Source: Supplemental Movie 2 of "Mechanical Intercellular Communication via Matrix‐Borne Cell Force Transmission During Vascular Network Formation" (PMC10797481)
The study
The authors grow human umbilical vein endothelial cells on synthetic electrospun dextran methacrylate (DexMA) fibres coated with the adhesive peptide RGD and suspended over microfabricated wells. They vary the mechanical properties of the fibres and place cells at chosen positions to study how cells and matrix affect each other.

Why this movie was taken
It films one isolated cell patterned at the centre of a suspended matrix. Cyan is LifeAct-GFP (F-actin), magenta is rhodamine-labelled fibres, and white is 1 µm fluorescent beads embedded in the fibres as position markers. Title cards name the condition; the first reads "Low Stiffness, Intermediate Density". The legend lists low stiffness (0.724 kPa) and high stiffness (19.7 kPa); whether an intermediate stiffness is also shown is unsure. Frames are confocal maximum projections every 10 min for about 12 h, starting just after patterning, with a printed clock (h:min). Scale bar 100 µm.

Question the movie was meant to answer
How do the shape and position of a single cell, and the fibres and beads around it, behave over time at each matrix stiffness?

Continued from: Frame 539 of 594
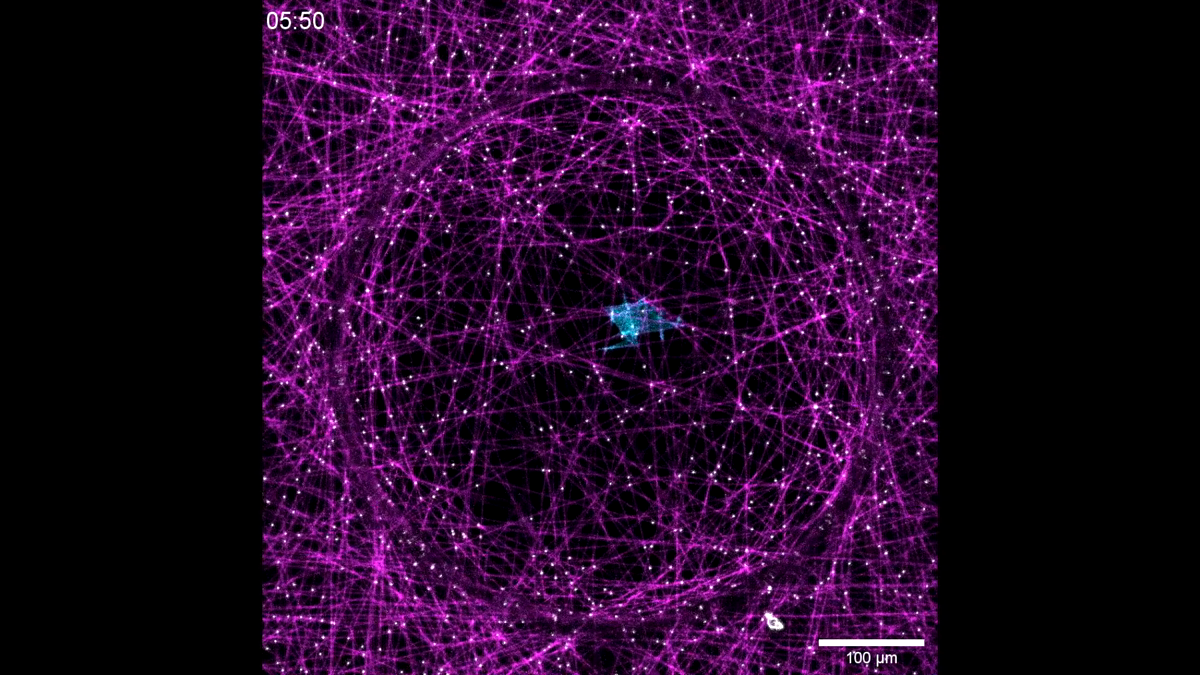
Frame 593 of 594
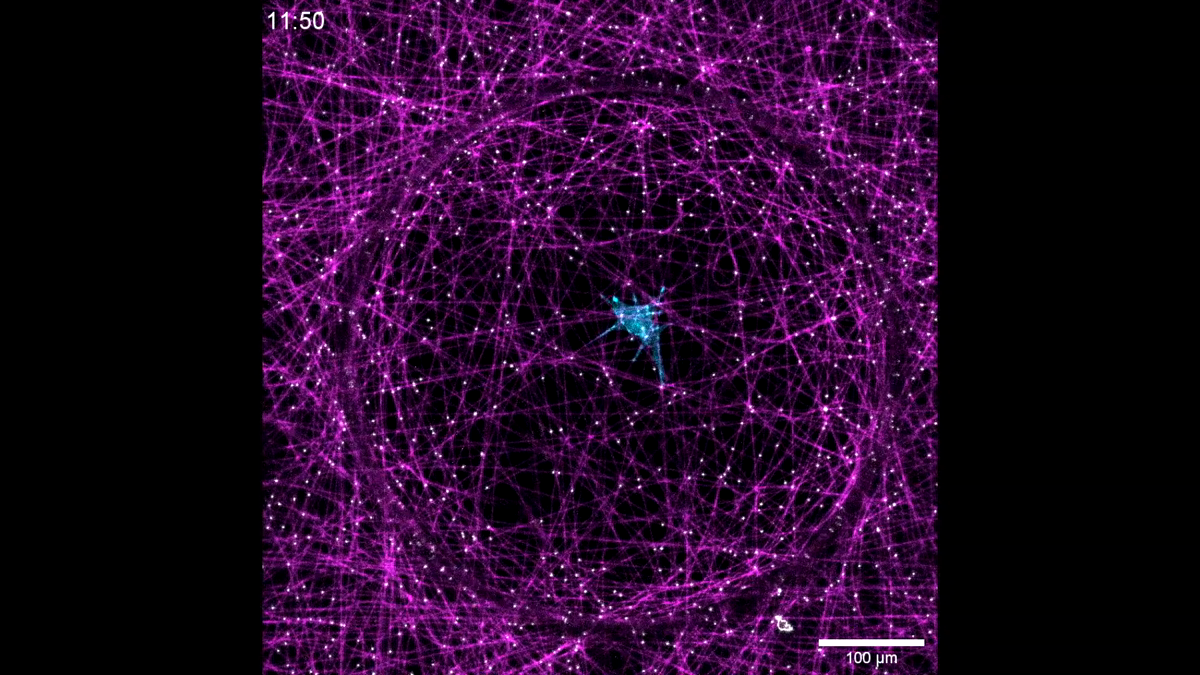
The high-stiffness cell stops migrating and becomes a stationary prober. Over six hours its body ends only about 5 µm from where it began once drift shared with the rim is subtracted, after swinging about 15 µm back and returning, so the earlier migration was transient. Its prongs keep turning over: it stretches diagonally by 07:50, regaining the region of converging fibres that once anchored its rear, sends two processes to one side by 08:50, withdraws to shorter spikes all around by 10:50, then extends a process about 45 µm long by 11:50 that reaches a beaded fibre crossing.

Actin assembly probably extends these prongs across gaps along fibres, while opposing adhesions probably stay balanced, so no single front wins. Nearby beads mostly stay within about 1 µm of their drift-corrected places, and the crossing just reached does not visibly shift, so the matrix is still not visibly recruited.

The softer-matrix cells were travelling at 15–20 µm/h over much of this late period. Gathered ligand may have helped them sustain a direction, but sparse local fibres or cell-to-cell variation could explain the difference equally well.

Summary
Each endothelial cell probably grips RGD-coated fibres through integrins, extends F-actin protrusions along them and pulls with myosin II. How far the matrix follows depends on fibre stiffness.

On soft fibres, the cell drew nearby beads in by 3–7 µm within 20 min and beads 60–150 µm away by 8–9 µm at 01:40, then collapsed into a 25 µm ball between 02:10 and 02:30. While it stayed round, until 07:30, the matrix recovered about 40% of its displacement. The cell stretched to about 75 µm by 08:30, migrated at 15–20 µm/h dragging a fibre knot behind it, and slowed in the last half hour.

At intermediate stiffness, the cell spread before visibly pulling and recruited matrix from 00:40, much of it by 01:40. It kept probing with competing prongs, then migrated at about 20 µm/h from 10:10.

At high stiffness, it stayed round for 20 min, spread to 90 µm by 01:00 and 115 µm by 03:00, released its rear by 04:50 and travelled about 45 µm. It then probed nearly in place until 11:50, while beads mostly stayed within 1 µm of their drift-corrected positions. Compliant fibres probably convert contraction into recruitment; stiff fibres probably bear it with little displacement.

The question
The movie answers partly. Shape: the soft-matrix cell rounded up for hours before elongating (frame 167), the intermediate cell branched and became bipolar by turns (365, 395), and the high-stiffness cell became broad and spiky (539, 593). Position: the two softer-matrix cells moved late, the soft one slowing by 12:00 (201) and the intermediate one still moving (399), whereas the stiff-matrix cell moved early, then ended within about 5 µm. Matrix: beads and fibres converged at low and intermediate stiffness (93, 365) but not visibly at high stiffness. The matrix contrast between soft and stiff is clear and agrees with the graded fall in fibre displacement reported for endothelial cells on stiffer DexMA (PMC6327038). Linking shape and migration to stiffness is not, because there is one cell per condition, starting shapes differed and local fibre density varied. Force was not measured.

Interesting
1. The soft-matrix cell stayed rounded for about five hours, then polarised without dividing. It collapsed at peak recruitment, so contraction may have outrun what the fibres and adhesions could support. In the companion Movie S3, a cell on sparser soft fibres also rounded for hours and re-extended, while one on denser soft fibres appeared spread in the frames sampled. The rounding is clear, the cause a guess. Test: lower myosin activity with a low blebbistatin dose, or crosslink the fibres during rounding, and time re-spreading.

2. Recruited matrix recovered only in part at both lower stiffnesses: the soft network lost about 40% of its displacement during rounding, and a bead cluster at intermediate stiffness sprang partly back as the cell edge withdrew. The rest may be entangled or still under load; the soft knot was dragged after the cell, so it was not free. In endothelial networks on DexMA, lysis left deformation largely permanent (PMC6327038). Confidence is moderate. Test: lyse a single cell and measure bead recoil, then see whether a second cell prefers the knot.

3. The high-stiffness cell migrated, then stalled while its prongs kept turning over. Without gathered ligand, opposing adhesions may stay balanced so no front lasts. Confidence is low: one cell in a sparse patch. Test: track many cells on stiff fibres with varied RGD or fibre density, imaging paxillin.

